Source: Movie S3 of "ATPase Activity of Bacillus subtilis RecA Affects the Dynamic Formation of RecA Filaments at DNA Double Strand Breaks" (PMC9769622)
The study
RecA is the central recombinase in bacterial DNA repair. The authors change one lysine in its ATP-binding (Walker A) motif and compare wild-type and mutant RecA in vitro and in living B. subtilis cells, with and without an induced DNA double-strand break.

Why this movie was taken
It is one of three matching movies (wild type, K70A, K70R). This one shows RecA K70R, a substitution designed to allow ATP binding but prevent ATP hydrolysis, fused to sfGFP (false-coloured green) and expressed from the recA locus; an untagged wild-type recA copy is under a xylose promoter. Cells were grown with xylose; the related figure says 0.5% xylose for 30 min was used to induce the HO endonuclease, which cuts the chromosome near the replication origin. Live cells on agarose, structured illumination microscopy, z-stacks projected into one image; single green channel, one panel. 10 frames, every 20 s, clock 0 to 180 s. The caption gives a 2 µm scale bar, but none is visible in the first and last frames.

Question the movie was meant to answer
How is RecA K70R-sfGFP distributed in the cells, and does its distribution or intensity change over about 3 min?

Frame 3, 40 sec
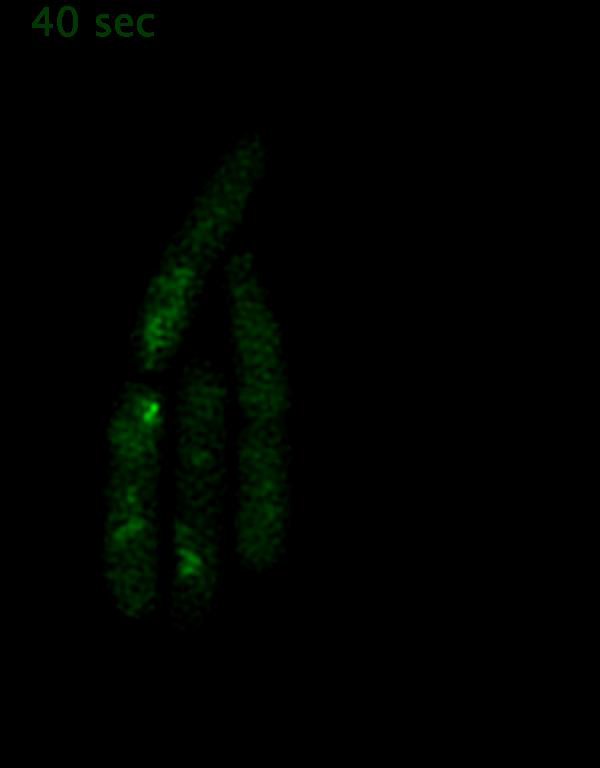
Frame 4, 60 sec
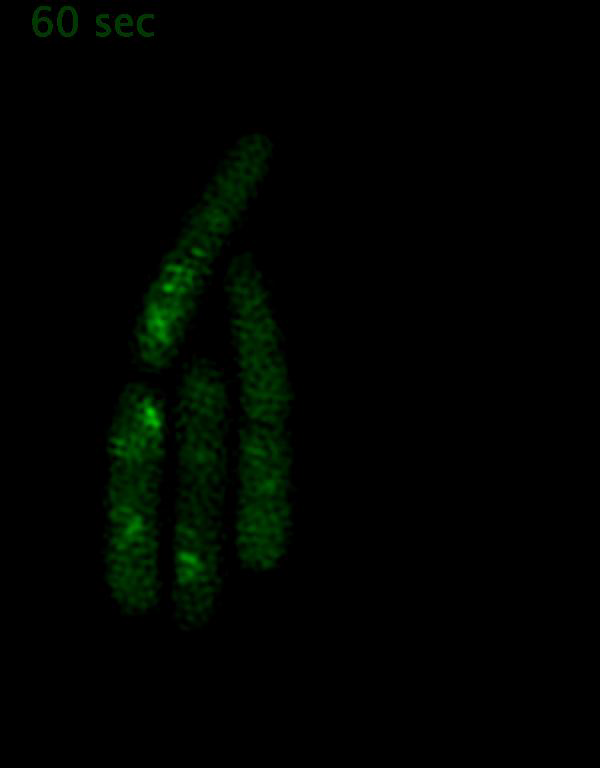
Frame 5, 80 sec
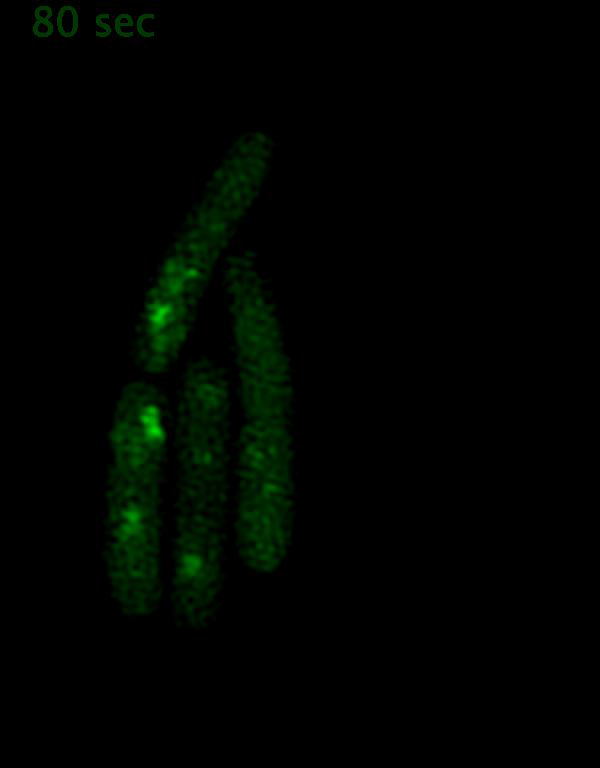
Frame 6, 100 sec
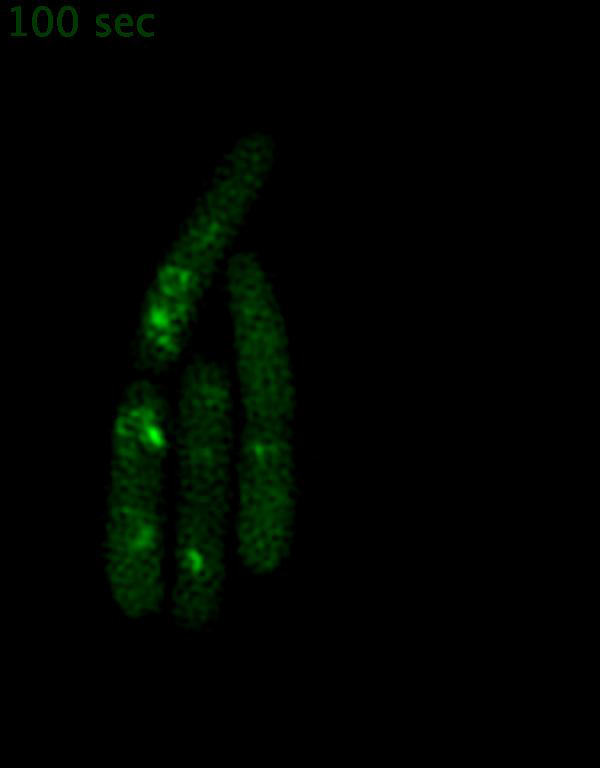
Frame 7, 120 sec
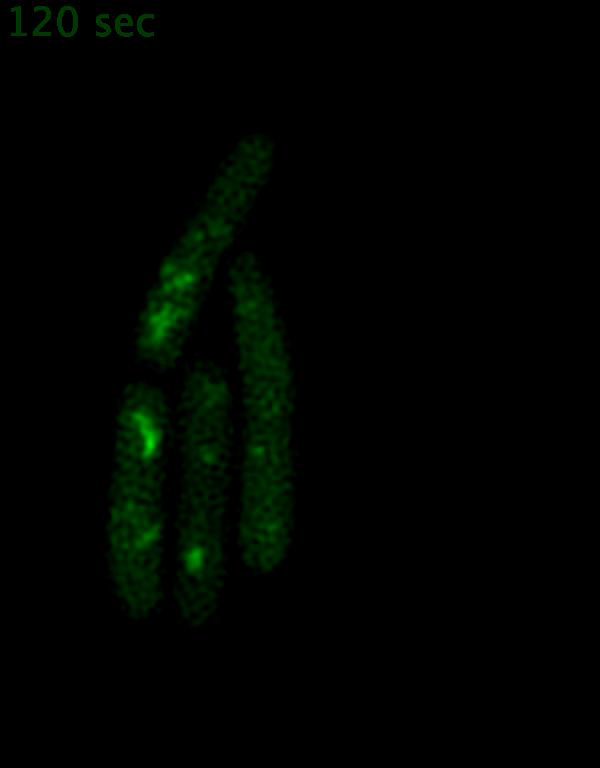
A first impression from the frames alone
A RecA K70R assembly extends in one direction: its inward tip advances while its pole-side end stays almost in place. Frames: the assembly is a compact focus at 20-40 s. It lengthens at 80 s, is an oval with an arch at 100 s, a curved bundle at 120 s and a patch plus lengthwise bar at 160 s. By eye the inward tip advances several times farther than the pole-side end recedes, along the side facing the third cell and toward the second assembly. This is closer to extension or unfolding from a retained end than to moving a whole body, which the notes left open. Knowledge: ATP hydrolysis has been proposed to drive RecA filament extension in E. coli (PMC8443446), so extension of a hydrolysis-blocked protein would matter. Inference: unfolding of a packed bundle, polymerisation, or help from untagged wild-type RecA could all do this. The shape at 100 s interrupts a simple steady advance.

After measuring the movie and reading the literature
RecA mutant cluster moves inward and elongates
In one bacterium, a cluster containing a DNA-repair protein that cannot burn ATP both moved away from the cell end and stretched to about twice its length within two minutes, so it did not simply grow from a fixed end.

B. subtilis RecA forms threads at broken DNA that extend and shift. The paper asks whether this needs ATP hydrolysis and says that K70R, which cannot hydrolyse ATP, forms weak structures without wild-type-like dynamics. The first reader saw one K70R assembly extend from a nearly fixed end at the pole.

What is untested comes first. There are no raw z-stacks, no nucleoid or break marker and no strain without wild-type RecA, so depth, cause and the role of ATP cannot be settled. A blot in the paper shows a lower RecA band beside the K70R fusion, probably untagged RecA, and the authors give the same warning.

The change itself is real in 1 assembly. The cell outline stays still after removal of sideways drift. From 40 to 160 s the tip advances about 40 px, and at low thresholds it outpaces the pole-side edge about 3:1. The connected object about doubles in length, which does not follow frame brightness.

The held end is not shown. At 60% of peak both edges move almost equally, and the brightest point moves 38 px. At 120-180 s a stretch of 1.7-2.1 combined with a shift fits within 0.7-2.4 px. Pure shift misses by 4.6-6.9 px and stretch held at the pole-side end by 5.0-7.4 px, although the combined fit has one more parameter. Signal leaves the pole region, but a strong end-held stretch would empty it nearly as much, and the fitted fixed point lies near or beyond the cell end, so a tether to the pole itself is not excluded. A fixed-window spread showed no trend, and the object was longer at 0 s than at 20 s. The best description is therefore movement plus elongation, with no clear gain of label.

It did not repeat. None of 9 traced objects in the wild-type and K70A movies both shifts and lengthens; 1 of 5 K70A objects shifts. The other 2 K70R objects do neither. One assembly cannot contradict "strongly reduced", but it shows that K70R structures are not always static.

Fig. 4C prints this cell without comment. Pole-derived RecA threads and moving foci are known in competent B. subtilis (PMC2727465), and a spot giving out a filament in E. coli (PMC8443446). What is left as new is one case in a mutant background, of modest interest.

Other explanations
1. Extension or unfolding with the pole-side end held (the reader's reading), about 18%. For: 3:1 edge speeds at low threshold; real lengthening; box shares near a 3-fold stretch. Against: the pole-side 5% point moves 13-14 px, fit error 5-7 px, nearly equal edge speeds at 60% of peak.
2. Turning, or redistribution between neighbouring bodies, in the projection, about 12%. For: longer at 0 s than 20 s, abrupt shape changes. Against: turning alone would not carry the brightest point 38 px.
3. Net polymerisation inward with loss at the pole (treadmilling-like), about 7%. Flat share speaks against net growth but not against exchange; nonlinear SIM makes intensity weak evidence.
4. Drift, focus or reconstruction artefact, about 3%. Drift was removed; brightness varies 2.5-fold between frames but does not follow length.

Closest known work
PMC2727465 (nearest; opened, passages): competent B. subtilis; functional GFP-RecA threads extend from a pole and change each minute, and discrete foci move through cells (data not shown). Same: pole-to-interior extension and mobile foci. Differs: DNA uptake, no ATPase mutant.
PMC9769622 (source, opened): same cell in Fig. 4C; text reports the behaviour only for wild type and K70A.
PMC8443446 (opened, passages): E. coli; a RecA spot gives out a filament across the cell, with ATP hydrolysis proposed to enable it. No hydrolysis-dead RecA imaged in the passages read.
PMC6028544 (opened, passages): E. coli foci without bundles at replication-dependent breaks.
Left as new: 1 K70R-containing assembly that both shifts and elongates. Nine searches showed no matching live case with a hydrolysis-dead mutant in titles and openings.

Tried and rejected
My first reading, that loss of signal at the pole refutes a retained end, was too strong: simulated end-held stretching comes close to the observed box shares. Fixed-window spread showed no trend (SD 9-14 px), against elongation; the connected-object length did. The rigid 40 s template still matches later frames at r 0.78-0.89, but pure shift fits the quantiles worse than stretch plus shift. An earlier WT shift (0.16) proved to be a peak switch: 0.02 with the same object followed. The K70A shift survives drift correction, reduced from 0.18 to 0.12. Kymograph correlations do not separate genotypes. The first K70A run failed and was repeated. K70R third-cell object shortens (rho -0.87) and the angled-cell object has no length trend.

